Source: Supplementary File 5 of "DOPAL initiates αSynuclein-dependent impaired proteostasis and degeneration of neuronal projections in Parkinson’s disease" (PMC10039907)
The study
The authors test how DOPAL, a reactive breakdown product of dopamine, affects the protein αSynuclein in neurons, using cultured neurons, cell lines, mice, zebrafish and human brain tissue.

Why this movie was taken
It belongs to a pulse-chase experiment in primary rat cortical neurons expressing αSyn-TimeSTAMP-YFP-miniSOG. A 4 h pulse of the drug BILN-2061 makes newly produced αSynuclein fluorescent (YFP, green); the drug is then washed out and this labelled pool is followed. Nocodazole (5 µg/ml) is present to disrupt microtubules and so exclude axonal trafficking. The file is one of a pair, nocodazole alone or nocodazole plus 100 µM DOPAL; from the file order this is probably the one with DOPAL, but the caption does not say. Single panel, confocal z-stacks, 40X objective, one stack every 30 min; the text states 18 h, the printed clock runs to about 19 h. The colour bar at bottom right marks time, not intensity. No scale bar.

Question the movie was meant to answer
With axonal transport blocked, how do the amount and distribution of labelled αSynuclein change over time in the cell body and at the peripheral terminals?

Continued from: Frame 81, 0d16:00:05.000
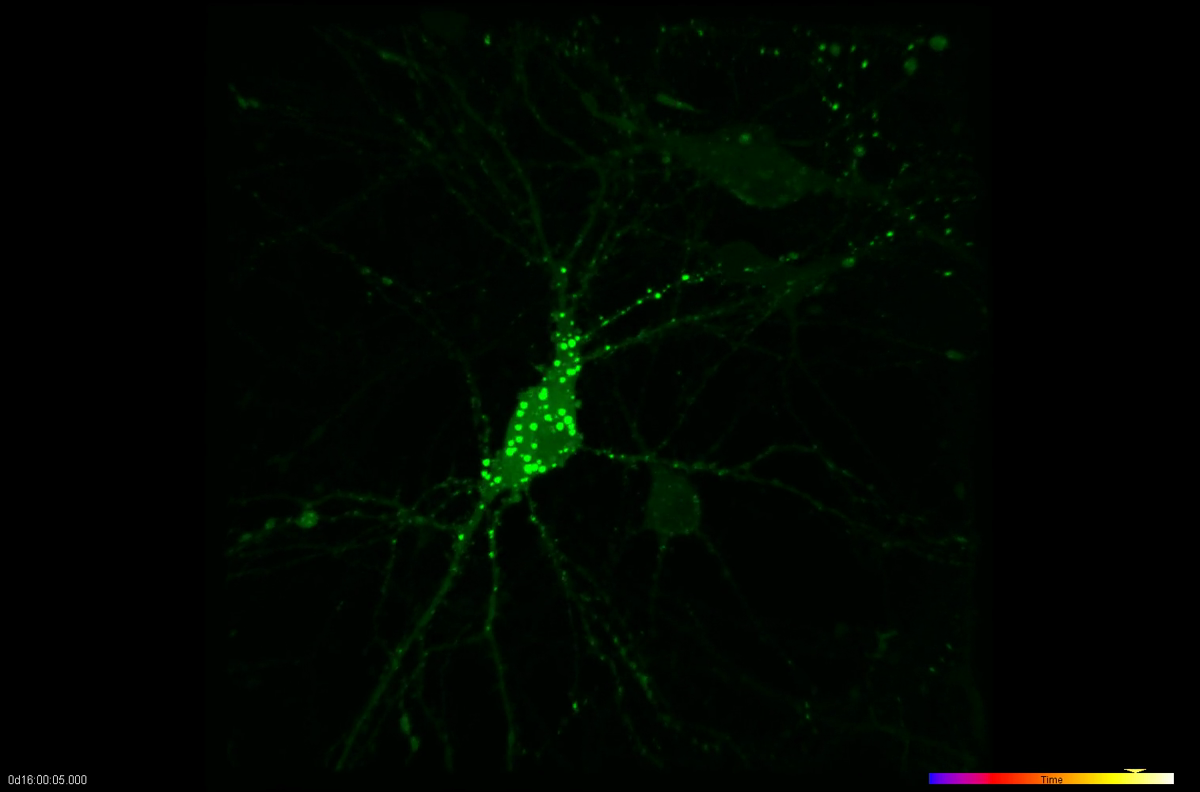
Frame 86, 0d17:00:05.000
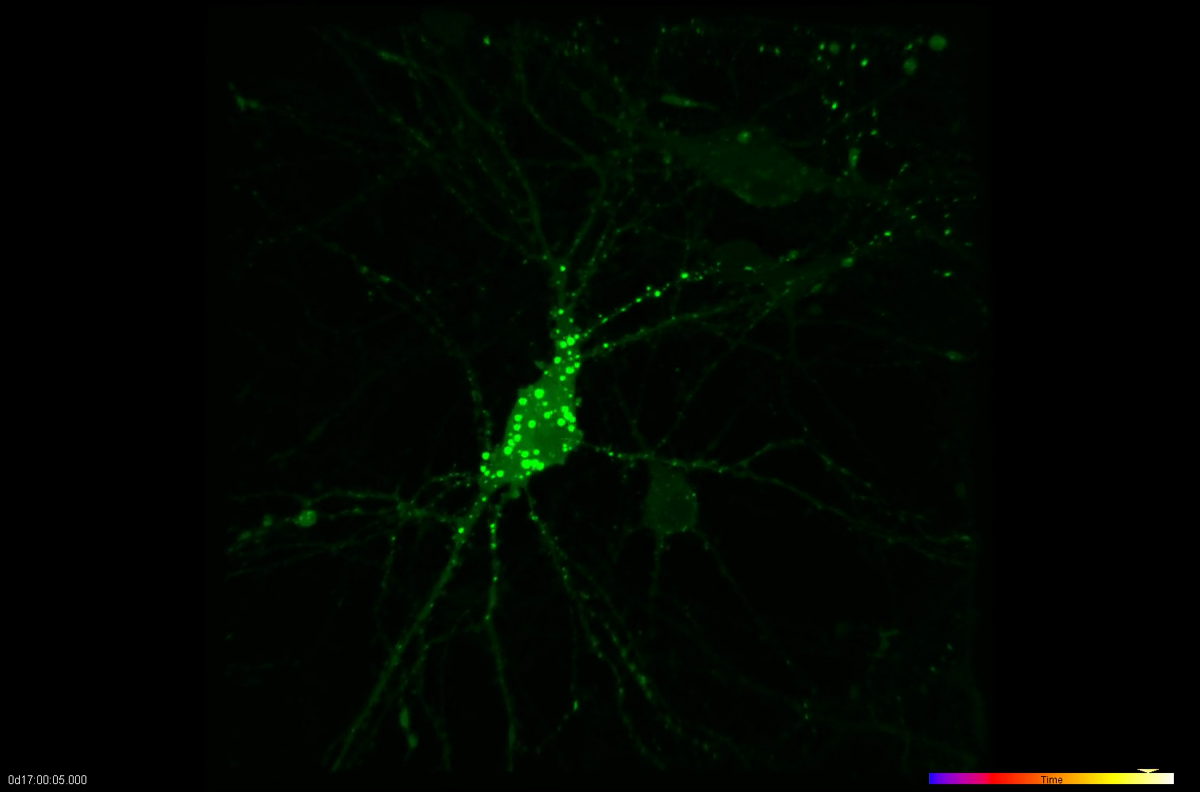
The bright neuron has reached a slow phase in which its αSynuclein bodies persist and rearrange locally, with little net growth. Near the base of the apical dendrite, two closely apposed bodies give way by 16.5 h to one round body that is still single at 17 h. Fusion of liquid-like assemblies or of vesicles fits this, although overlap in depth could mimic it. By contrast, the tight lower-edge cluster still shows separate lobes, so contact does not quickly lead to merging. The trio on the opposite side closes into a short row without further enlargement, so recruitment there has probably slowed.

The cytoplasm and basal dendrites continue to brighten, so the soluble αSynuclein is not being exhausted. The round neighbour is still gaining labelled αSynuclein, with brighter puncta along its outer edge. Its outline also becomes more angular, through a change of shape or depth. Like the brightest neuron, it therefore clusters αSynuclein as its own signal rises.

Beads toward the triangular neighbour and the remaining distal terminals largely persist, suggesting stable local retention of the remaining peripheral αSynuclein. The bright neuron's main dendrites remain continuous.

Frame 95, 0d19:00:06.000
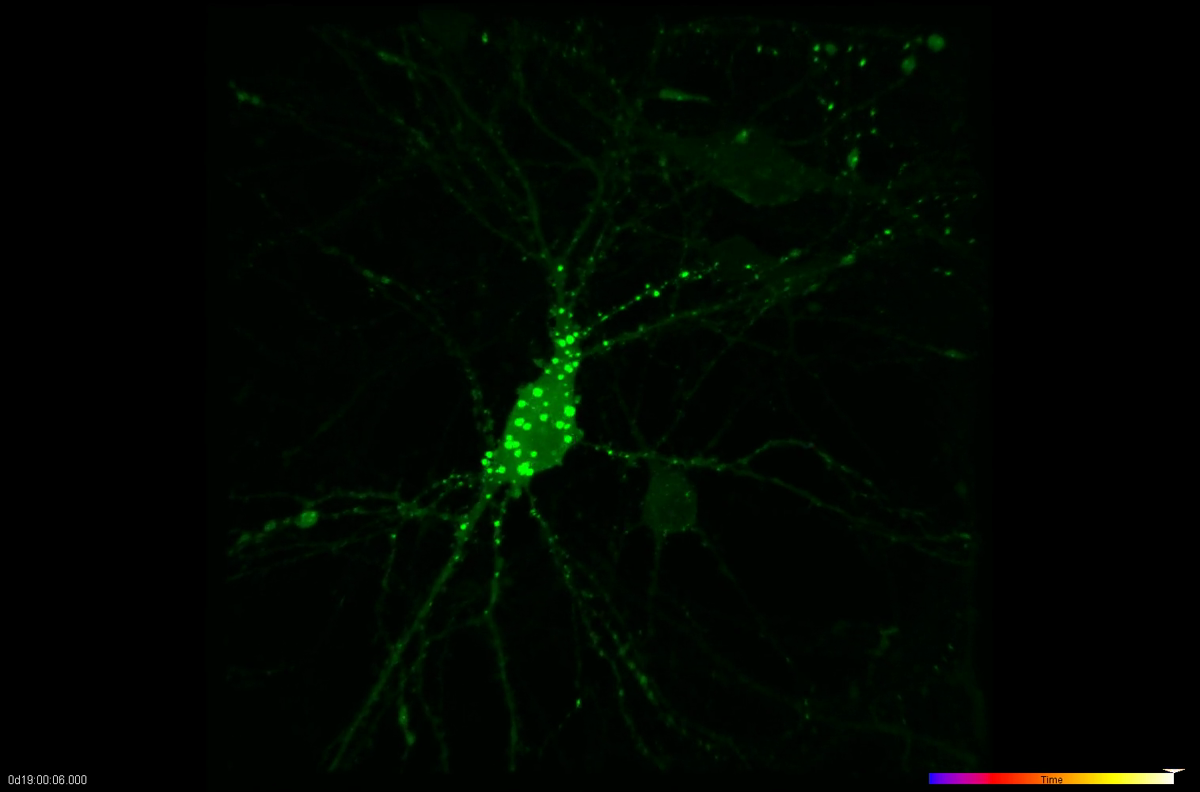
The bright neuron ends the movie still consolidating its αSynuclein, by joining existing bodies more than by making new ones. Along the edge facing the triangular neighbour, the short row of large bodies becomes one large round body by 19 h. At the corner facing the round neighbour, several small bodies give way to a single one by 18.5 h. The lower-edge cluster draws into a compact, still lobed mass, while bodies on the other long edge pair and regroup. Fusion or tight clustering fits all three. The large body below the apical dendrite barely changes, so recruitment there is slow.

The cytoplasm brightens a little further, again arguing against exhaustion of soluble αSynuclein. The upper neighbour's soma fades, through loss of protein or a change of depth.

Beads and many of the remaining terminals persist, with a few more lost. Overall, this soma retains and reorganises its αSynuclein, whereas the periphery lost part of its signal earlier and then largely held the rest. The main dendrites remain continuous, but swellings persist on thin distal processes. The companion nocodazole movie, probably without DOPAL, shows one soma losing over nine tenths of its signal by 9 h without such bodies. That agrees with DOPAL slowing clearance, but one cell per condition cannot prove it; the bodies' identity needs organelle or aggregation markers.

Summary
A 4 h BILN-2061 pulse preserves YFP on newly made αSynuclein, so the signal should follow one protein cohort while nocodazole blocks long-range axonal supply. At 0 h the brightest neuron holds this cohort diffusely in its soma and dendrites, and bright puncta, probably boutons, mark the periphery. Fine somatic puncta are clear by 2.5 h and brighten by 4.5 h. From 5 to 7 h they multiply to about a tenth of the soma's signal while the diffuse pool dims, which fits recruitment of existing protein by assembly or endolysosomal capture, with breakdown or bleaching adding to the dimming. From 8 to 12 h the bodies enlarge and group, showing that short-range movement persists. About half of the terminals followed beyond the upper and triangular neighbours are lost by 12 h; later loss is slow. From 12 to 19 h bodies pair, regroup and apparently merge, while the somatic diffuse signal returns to about its starting level and puncta stand out along the dendrites. The upper neighbour forms small puncta from about 11 h and the round one from about 14 h. The bright neuron's main dendrites remain continuous, although its soma becomes more angular, beading increases and swellings grow on thin distal processes, so stress cannot be excluded.

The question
The movie answers partly. The brightest soma retains labelled αSynuclein and repackages it from diffuse (0 h) to punctate (4.5 h) to large bodies (12–19 h). Its total dips by about an eighth below the start near 7 h, then ends about a third above it, a minimum because some bodies saturate. The terminals diverge: of 64 puncta followed, about 80% remain at 4.5 h, half at 12 h and 40% at 19 h, while beads on the process toward the triangular neighbour brighten. Blocked transport therefore does not fix the distribution. The late rise means the cohort is not strictly closed, so late amounts are not pure retention. In the companion nocodazole movie (Supplementary File 4, probably without DOPAL), one soma falls below a tenth of its signal by 9 h without large bodies, and few of its puncta persist. That is consistent with DOPAL slowing somatic clearance, but each condition shows one main cell, expression may differ, and which file had DOPAL is unconfirmed. In neurons and cell lines, DOPAL makes αSynuclein oligomers and raises its monomer level (PMC5233976), which makes the reading plausible. Bouton identity and parent cells remain unknown.

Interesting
First, the bright neuron's nucleus stays dimmer than its cytoplasm throughout, but the contrast weakens, from about 0.6 of the typical soma signal at the start to about 0.75 at 19 h. αSynuclein may enter it, or overlying bodies and cytoplasm may add signal. The weakening is fairly certain, its cause is not. A nuclear marker with single-plane quantification would decide.

Second, some bodies apparently merge, including a row of large ones that becomes a single round body by 19 h, yet the lower-edge cluster stays lobed from 16 to 19 h. This could mean gel-like assemblies or tethered vesicles. My confidence is moderate for persistence, low for identity. FRAP, LAMP1 and phospho-αSynuclein staining, and miniSOG electron microscopy would test it.

Third, the bright soma's diffuse signal rises by about 40% from 12 to 19 h, and the round neighbour's soma more than doubles after 8 h. The bright soma's outline shrinks by only about 5%, so concentration by shrinkage is a poor explanation. Somata in another movie of this study (Supplementary File 2) also rebrighten after an early fall, so late labelling of new copies is likelier; my confidence is moderate. A translation inhibitor after washout would test it.

